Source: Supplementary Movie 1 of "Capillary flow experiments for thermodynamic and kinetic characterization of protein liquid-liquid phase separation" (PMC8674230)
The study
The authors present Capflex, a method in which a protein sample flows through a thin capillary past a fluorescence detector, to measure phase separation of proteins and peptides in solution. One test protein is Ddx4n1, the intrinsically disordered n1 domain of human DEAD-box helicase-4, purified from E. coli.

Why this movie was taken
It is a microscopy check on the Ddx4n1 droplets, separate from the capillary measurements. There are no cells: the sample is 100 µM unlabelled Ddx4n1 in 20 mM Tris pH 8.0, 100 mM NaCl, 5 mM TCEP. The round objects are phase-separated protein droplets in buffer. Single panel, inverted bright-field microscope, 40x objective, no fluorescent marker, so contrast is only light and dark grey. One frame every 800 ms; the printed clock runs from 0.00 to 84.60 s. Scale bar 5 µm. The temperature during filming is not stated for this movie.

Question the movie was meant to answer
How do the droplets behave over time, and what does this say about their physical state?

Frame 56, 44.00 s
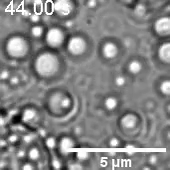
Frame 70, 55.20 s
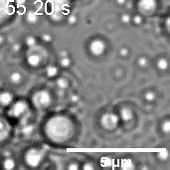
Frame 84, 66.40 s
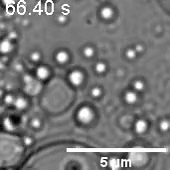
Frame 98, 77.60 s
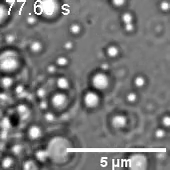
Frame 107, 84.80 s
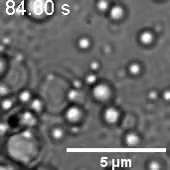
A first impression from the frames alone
A droplet abruptly becomes a thin stationary disc, probably by wetting the glass. At 44.00 s the droplet has a strong dark rim. At 44.80 s it is a faint, wider disc, and its outline stays in place to the end while others drift past. An overlapping bright droplet stays sharp, so defocus explains this poorly. Spreading that starts suddenly and then stops suggests rupture of a buffer film against the glass followed by partial wetting. Protein lost to surfaces could bias measurements in glass capillaries, although that link is my inference.

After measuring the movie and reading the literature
A protein droplet probably spreads on the glass
In one event in one movie, a Ddx4 protein droplet loses most of its contrast and widens within about one second, drifts for about four seconds and then stays put while others move past, as expected if it spread on the glass, which Ddx4 droplets are already known to wet.

What cannot be tested comes first: the movie has no axial view, one frame per 0.8 s and no passivated control, so contact with the glass is inferred from one event.

The abrupt change is real. Between 44.0 and 44.8 s one droplet's dark rim widens from 12 to 16 px and settles at 17-18 px, about 0.9 um by the printed bar. Its interior falls from 42 to 7 grey levels above background and stays low. In the same step 0 of 11 other matched droplets lose more than 30% of brightness, although 2 of 13 dimmed to 0.59-0.70 one step earlier. A fit then finds the disc at the same place and size in 24 of 29 frames 62-90 and 10 of 17 frames 91-107, against 0 of 37 earlier frames. A blind scan of the movie finds it in 6 of 9 later windows, 0 of 12 earlier ones, and no other recurring disc.

The first reader's wording needs correction. The disc drifts about 6 px with the flow for some 4 s before stopping. Its last 15 s are crowded and its outline less certain. Enlargement may start slightly before 44.0 s. A single-frame outline correlation did not support persistence, because droplets lie over the rim.

Spreading on glass followed by pinning is the best account, about 70%. A change in height of this droplet is the main rival. A halo from the bright droplet above it is unlikely, since the disc is seen alone at frames 73 and 84-86. A nearby droplet shows similar rings for three frames and leaves intact, over a mark that was there before, so rings alone are not evidence of wetting. Contact angle is only bracketed (36-94 degrees), and film rupture is untested.

The other movies show alpha-synuclein and are no control. The paper uses this movie for fusion; Supplementary Fig. 6 shows only in-plane droplet sizes. The peer-review file acknowledges sedimentation and wetting in bulk imaging. The nearest paper measures Ddx4N contact angles on untreated glass, with partial wetting or drying by variant, and spreading on glass is a recognised problem. Loss in glass capillaries is not tested here, and Ddx4n1 runs include a Tween coat. This is a probable single instance of known behaviour, of modest interest.

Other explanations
1. This droplet changes height and is trapped out of focus (about 15%). For: one focal plane; it slides at first; fixed-mark contrast was too noisy to exclude small focus changes; 2 of 13 droplets dim across 55-56. Against: the outline stays sharp and 17-19 px for over 20 s, and 0 of 11 matched droplets dim by over 30% across 56-57.
2. It fuses into an already wetted patch (about 10%). For: a faint stationary mark at about (60,104) in frames 35-42 (correlation 0.76-0.89 with frame 38). Against: only 0.32 with the post-event pattern, at the 95th percentile (0.31) of shifted controls.
3. Lens or halo effect of the overlapping bright droplet (under 5%). A droplet over the fixed mark at (128,120) shows rings in frames 56-58 and leaves intact by frame 60, and that mark predates it (correlation 0.62-0.72 between frames 16-33 and 57-82). The disc, however, is seen without the droplet at frames 73 and 84-86.
4. Splice or display artefact (under 2%): brightness varies by frame (median 83-161), but contrast was compared within frames.

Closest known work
Nearest: PMC11919390 (opened). Ddx4N condensates on bilayer, untreated and siliconised glass at Tris pH 8, confocal contact angles. Same: Ddx4 disordered region on bare glass, partial wetting or partial drying by variant. Differs: static angles, contact radius over 10 um. Left as new: one sub-micrometre droplet apparently caught spreading, then stopping.
PMC11145189 (opened, passages): condensate spreading on glass as a known problem, with Pluronic F127 passivation; other condensates.
PMC12661020 (opened, passages): alpha-synuclein condensates wet glass over hours.
PMC10203268 (abstract only): condensate wetting transitions on membranes.

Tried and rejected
Unrestricted circle fit caught neighbouring droplets; replaced by a restricted fit with a pre-event null. Simultaneous spreading of a second droplet at (130,120): rejected, it left intact and the mark predates it. Blind scan for further discs: positive for this one, three isolated single-window hits elsewhere, none recurring; it cannot detect discs outside r 14-23 px or near the edges. Focus test on fixed marks: too noisy. Outline correlation with frame 84: fails under overlying droplets. Preformed patch as seed: too weak to claim.

